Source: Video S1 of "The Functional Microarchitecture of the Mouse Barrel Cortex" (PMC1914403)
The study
The authors use two-photon calcium imaging in layer 2/3 of the barrel cortex (the whisker area) of living, anaesthetised young mice (C57BL/6J, postnatal day 18-25). They test whether single action potentials can be detected in individual neurons, and map the responses of many neurons to whisker deflection.

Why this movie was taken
It shows raw recordings of activity without whisker stimulation, with no background subtraction. Cells were bulk-loaded with the calcium dye Fluo-4 AM, which is brighter when calcium rises; the dye also labels neuropil and astrocytes. It is shown here in greyscale, as a single panel. One neuron near the centre was recorded at the same time with a cell-attached electrode, and its action potentials are played as sound. The paper's frames are 32 scan lines taken every 64 ms, in 3.2 s trials of 50 frames; how the movie's frames and playback speed map onto these is not stated. The first frame is only partly filled. No clock or scale bar is visible.

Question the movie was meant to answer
Does fluorescence in the cell bodies change over time without whisker stimulation, and how does it relate to action potentials in the recorded neuron?

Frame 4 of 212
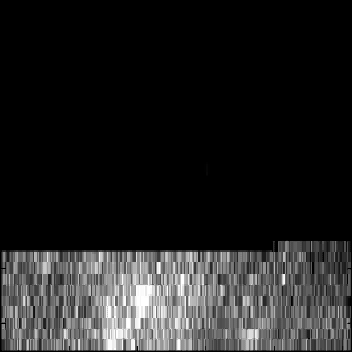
Layer 2/3 of the barrel cortex is a mesh of neuron cell bodies, mostly excitatory pyramidal cells with some inhibitory interneurons, set among astrocytes and a dense neuropil of axons, dendrites and fine glial processes. These neurons receive whisker signals relayed through layer 4, but recurrent and long-range inputs also drive them when the whiskers are still. When a neuron reaches threshold, its action potential opens voltage-gated calcium channels. Calcium enters within milliseconds, binds Fluo-4, and is then cleared by pumps and exchangers, so in other work the soma brightens abruptly and fades over hundreds of milliseconds or longer. The electrode on one neuron reports its spikes directly, testing whether this calcium signal can reveal sparse spontaneous firing, even single spikes.

For now, only the lower part of the field has been scanned, and the tissue there already fluoresces throughout, as expected when dye fills the neuropil as well as somata. A compact bright patch spanning several scan lines is probably a dye-loaded cell body, with fainter candidates nearby, but one partial frame cannot separate neuron from astrocyte, or high calcium from heavy dye loading. The recorded neuron near the centre probably lies in the unscanned region, so its activity cannot be judged yet.

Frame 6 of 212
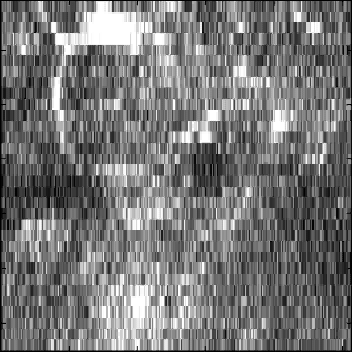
The layer 2/3 tissue can now be read across the whole field, but the new signal in the upper part comes from the scan being completed, not from cells becoming active. One intensely fluorescent cell body, cut off by the edge of the field, sends out a thin, curved process, and is probably an astrocyte. In other work, Fluo-4 AM loads glia preferentially (PMC11727817), and astrocytes extend processes toward neighbouring synapses and blood vessels. A dye-filled dendrite remains possible, and strong loading would make the cell bright even at resting calcium. Much of this cell is at the display's maximum, so a modest calcium change could go unseen.

The compact patch in the lower tissue stays bright in the same place across both scans, which favours a steadily loaded structure over noise, though a slowly decaying calcium signal is not excluded. The fainter spot beside it toward the field's edge is dimmer but still above its surroundings, so it may also be a real loaded structure. A fainter rounded soma lies near the left edge, below a dark area. That dark area and another near the centre may be vessels or poorly loaded somata. No spike-linked calcium rise can be identified yet in the recorded neuron.

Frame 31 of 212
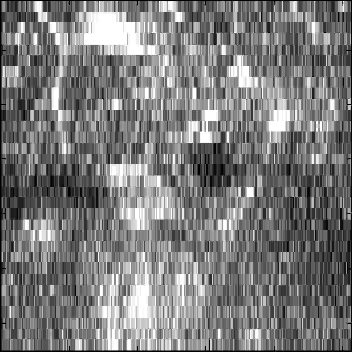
A local calcium rise has probably occurred in one or two adjoining cell bodies just left of the field's centre. Their fluorescence stayed moderate through most of the interval, rose between frames 23 and 27, and by frame 31 had partly faded but remained above its earlier level. A fast rise and slower fall would fit a neuron firing one or more action potentials, with calcium entering through voltage-gated channels and then being cleared. With no whisker stimulus, the drive was probably recurrent or long-range synaptic input. The position is compatible with the recorded neuron, but without its spike record, neither the cell's identity nor the link to spikes is established.

The intensely bright cell, its curved process and the spots bordering the central dark area hold their places without a comparable rise, so tissue movement or a general brightness change is unlikely to explain it. The lower patch's persistence now favours steady dye loading over a decaying transient.

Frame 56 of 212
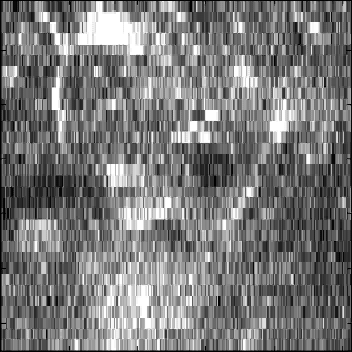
The cells just left of centre are probably clearing their calcium in two steps. Their fluorescence was nearly 20% above rest around frames 24–27, had halved by frame 29, and then falls much more slowly: still about 10% up through frame 43 and about 7% up to frame 56. Pumps and exchangers would clear calcium once firing stops, while Fluo-4 itself slows the fall by buffering, and one or a few further spikes could prolong the plateau. Scan noise of one to two per cent is too small to explain the plateau as a whole, but not its single-scan flickers.

Upper and lower parts rose together and fade together, so this may be one soma with a dimmer middle, or two tightly apposed somata active at once. By frame 56 the dimmer middle shows again between two brighter remnants, though the cell is not yet back at rest. Elsewhere, the curved process and the spots above the dark area hold steady, so the decline is not general bleaching. No other cell shows a convincing transient, consistent with the sparse spontaneous firing known in layer 2/3 (PMC6370338).

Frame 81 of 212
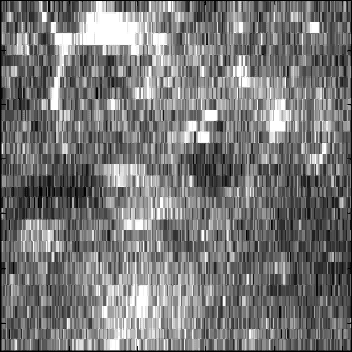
The layer 2/3 cells settle near resting calcium, with no convincing new transient. The pair left of centre, still slightly raised at frame 56, drops by about frame 60 to within two or three per cent of its starting level and stays there. Its earlier calcium load has therefore largely been cleared, and the remnants are probably resting dye fluorescence. Without whisker input, such quiet stretches between spontaneous spikes are expected of sparsely firing layer 2/3 neurons. They do not prove silence, because a single spike's small calcium rise could be lost in the noise of a soma covered by only a few scan lines.

The intensely bright cell and its process show no sign of a calcium wave, but the cell body is too close to the display's maximum to reveal a modest rise. Its probable astrocyte identity rests on loading and shape. The central dark area also persists, fitting an unlabelled vessel or a poorly loaded soma; the bright spots beside it could be glial processes. A faint oblique process to its right recurs in the same place, so it is probably a real dendrite or glial process whose flicker is scan noise.

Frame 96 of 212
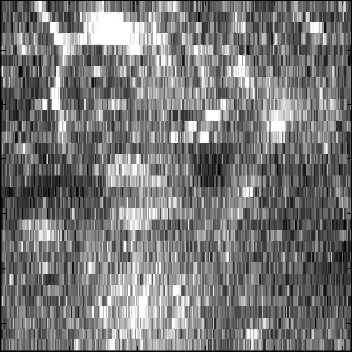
The layer 2/3 neurons probably remain near resting calcium, as no cell body shows an abrupt rise followed by decay. The pair left of centre brightens slightly in some scans and dims in others, but no more than it did around frame 81, so a single spike in either cell can be neither claimed nor excluded. The diffuse glow in the lower tissue also varies slightly. In other work, neuropil fluorescence follows the summed activity of many axons and dendrites (PMC5519560), but this variation is too small and irregular to read as a population event.

Stable structure is clearer. The thin oblique process below and to the right of the dark area keeps its place, which further supports a real dendrite or glial process. The curved process continues past its junction with the intensely bright cell to the field's edge, so it may be a branched astrocyte process, perhaps following a capillary, or a separate fibre passing by.

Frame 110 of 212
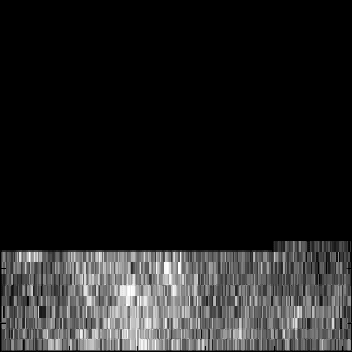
The layer 2/3 neurons are probably being sampled at the start of a second trial, after a blank gap in the movie from frame 98 to 109, so the dark upper field is tissue not yet scanned, not cells losing calcium. Only the lower tissue is visible, much as at frame 4. Its broad bright patch is still there, which again favours steady dye loading over a slowly decaying transient. The patch is dimmer and more diffuse than at frame 96, probably because tissue or focus has moved, but one partial scan cannot show whether calcium fell.

The pair left of centre, and so the likely region of the recorded neuron, is out of view. Because the pause between trials is unknown, those cells may have fired and recovered unseen.

The first trial occupies 94 movie frames holding 49 distinct scans, close to the 50 scans of a 3.2 s trial, so each movie frame lasts about 33 ms. The earlier calcium rise then took no more than one or two 64 ms scans, and most of it was gone after about 1.2 s. That would suit Fluo-4 reporting one or a few spikes, but the spike record is still needed.

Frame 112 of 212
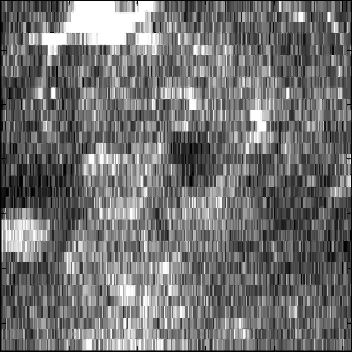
The rounded cell at the left edge probably enters this trial with raised calcium. It is the soma seen near that edge in the first trial, but it now stands about 1.6 times as bright as the general neuropil, against about 1.25 times then. A spike or burst during the unseen gap would explain this. Tissue has also moved between trials, so a focal plane that cuts the cell better is an alternative, and only a later decline could separate them. The darkness above it may be a vessel.

The upper tissue has reappeared because its scan is complete, and frame 111 only repeats the partial scan before it. The pair left of centre shows two moderately bright remnants with a dimmer gap between, as after its earlier recovery, which fits near-resting calcium.

The probable astrocyte, its process and the central dark area have all shifted together by about a twentieth of the field's width. The astrocyte's soma now looks larger and its process fainter, so the focal plane has probably changed too. The same cells can still be followed across trials, but their brightness cannot be compared directly.

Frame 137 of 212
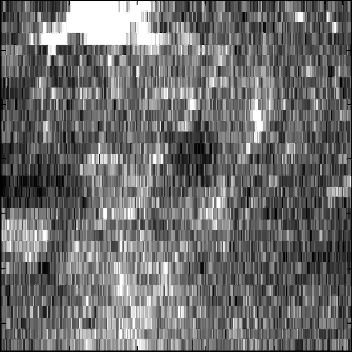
The neuron-sized cell body at the left edge is probably recovering from a calcium rise that began before this trial. Its fluorescence holds to about frame 116, then falls smoothly, losing about an eighth of its brightness by frames 133–137, roughly 0.6 s later, while staying above its surroundings. That decline fits calcium extrusion and release from Fluo-4 after one or more unseen spikes, and makes steady loading alone unlikely. The onset was not recorded, so a slow glial signal remains possible, but the rest of the field does not move with it, which argues against a focus shift.

The surrounding neuropil also dims by about 4%, much less than the cell, and the oblique process tends to be brighter in the first scans. In other work neuropil fluorescence sums activity in many axons and dendrites (PMC5519560), so the cell may have fired during a weak population event now dying away; bleaching could contribute. The pair left of centre shows only this small shared decline, with no transient of its own, in keeping with sparse layer 2/3 firing. The probable astrocyte is saturated here, so modest calcium changes in it would be hidden.

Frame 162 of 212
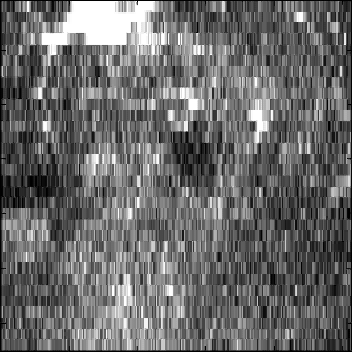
The left-edge cell goes on losing calcium and probably reaches rest near the end of this interval. Its fluorescence keeps falling after frame 137, pauses around frames 150–158 without brightening again, and by about frame 160 has lost roughly a quarter of what it had when the trial opened. A smooth fall lasting about 1.5 s fits calcium extrusion slowed by the dye. In other work, somatic events in neurons loaded with a related dye decay with a time constant of about a second (PMC5519560), whereas astrocyte events in layer 2/3 had a median duration of 22 s (PMC2424136), so a neuron is the likelier identity. The neuropil also settles to a steady, slightly lower level.

No other soma shows an abrupt rise and slower fall. The pair left of centre varies no more than scan noise allows, too little to claim a spike. The spots bordering the dark area flicker from scan to scan, but without any lasting trend or detectable sideways movement, so this is probably noise rather than glial calcium or breathing. The dark area persists, still fitting a vessel or a poorly loaded soma.

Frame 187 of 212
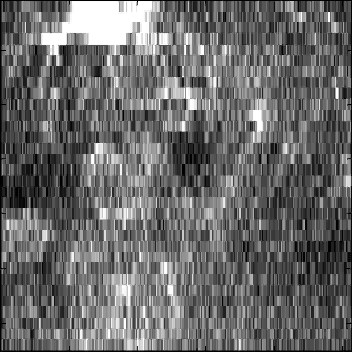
The layer 2/3 neurons stay near resting calcium. The left-edge cell has stopped fading and holds a steady, dim level, so its long decline earlier in this trial is best read as recovery from a calcium rise, with a time constant of about a second, and not as steady loading. Its rounded outline is still visible because resting dye keeps the soma above its surroundings.

The soma region left of the dark area, which includes the pair followed earlier, looks fuller around frames 166–170, but it is less than 2% above its average, within scan noise. A rise like the one near frames 23–27, almost 20%, would have stood out clearly, so a strong burst there is unlikely. A single spike producing only a few per cent could still be missed, and the electrode record would be needed to tell.

The neuropil is level too, as expected of a quiet stretch between spontaneous events, when few axons and dendrites are active together. The spot above the dark area varies from scan to scan without a sustained change, so no glial calcium rise can be claimed.

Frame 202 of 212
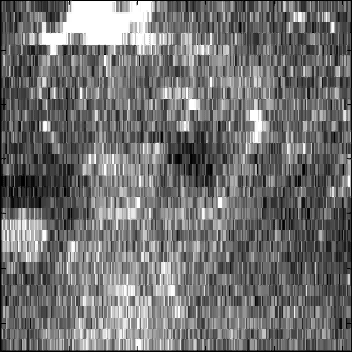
The cell at the left edge has very probably just fired, giving the clearest calcium rise in this movie. Its soma is at rest through the scan at frame 192 and over 40% brighter in the next scan, at frame 194, so the rise took about 64 ms or less. It then declines to about 30% above rest by frame 202, a quarter of a second later. This fits calcium entering through voltage-gated channels during one or more action potentials, then leaving slowly while Fluo-4 buffers it. Astrocyte calcium events last far longer in other work (PMC2424136), so the cell is probably a neuron.

The neuropil follows. It rises slightly from frame 194 and more clearly at frames 200–202, when the lower tissue is 6–14% brighter and the upper tissue hardly changes. That unevenness argues against a change in illumination, so many axons and dendrites are probably becoming active together. In other work, general anaesthesia synchronises layer 2/3 neurons in barrel cortex (PMC4830828). The cell may therefore have fired early in a population event. The pair left of centre gains only a few per cent, so it shows no clear spike. The left-edge cell lies away from the centre, so it is probably not the recorded neuron, and its spike number remains unknown.

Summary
Layer 2/3 neurons fire sparsely even when the whiskers are still (PMC6370338), probably driven by recurrent and long-range synapses. In other work, each action potential opens voltage-gated calcium channels, so Fluo-4 in the soma brightens abruptly, then fades as calcium is cleared. The movie shows two segments (frames 4–97 and 110–203), each with 49 distinct scans, close to one 3.2 s trial, so a movie frame is about 33 ms. In the first, one soma, or two tightly apposed ones, left of centre rose nearly 20% between frames 22 and 25, halved that by frame 29, stayed 7–10% up to about frame 56 and was near rest by frame 60, about 1.2 s in all. In the second, the left-edge soma began bright, decayed with a time constant of about 1.1 s to a steady level by frame 160, then jumped by over 40% within one scan (frames 192–194) and was fading by 202. Neuropil brightness sank by about 8% alongside that decay and rose again by frames 200–202, most in the lower tissue. An intensely bright cell, probably an astrocyte, showed no clear transient, though saturation could hide one. Between segments the tissue shifted by about a twentieth of the field's width, and probably in focus.

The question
The movie answers this partly. Soma fluorescence very probably changes without whisker stimulation: the left-edge cell decays from frame 116 to 160 and rises at frame 194, and the cell or pair left of centre rises at frames 24–25 and recovers by frame 60. Each soma changes several times more than the surrounding neuropil, and the tissue does not move within a trial, so local calcium is the likeliest cause. Smaller flickers, such as frames 166–170, are within scan noise. The relation to action potentials is not answered by the frames, because the spikes are in the soundtrack, which I did not have. The recorded neuron is unmarked; the soma left of centre is the better candidate by position, but neither rise can be assigned to its spikes.

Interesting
1. The left-edge soma jumped at frame 194, before the neuropil rose most clearly at frames 200–202, and neuropil was also raised while its earlier transient decayed. This could mean that the cell fires with population events, such as the synchrony known under anaesthesia (PMC4830828), and sometimes near their start. I am confident of the soma's rise, moderately of the neuropil's, and little of the link from two events. Longer recordings with a field-potential electrode would test it.

2. The oblique process beside the central dark area was brighter early in the second segment, while the left-edge soma was recovering, and perhaps again at frame 200. It may be a dendrite carrying calcium signals, and it seems to line up with the bright elongated structure nearby. Confidence is low. An image stack with the astrocyte dye sulforhodamine 101, and faster line scans along the process, would separate dendrite from glia and signal from noise.

3. The two dark areas persist across segments, shifting with the tissue. They could be vessels, with the probable astrocyte's curved process following another, or poorly loaded somata. Confidence is low. Filling the blood with a fluorescent dextran would reveal vessels, and simultaneous calcium imaging could then ask whether nearby neuronal firing changes their diameter.

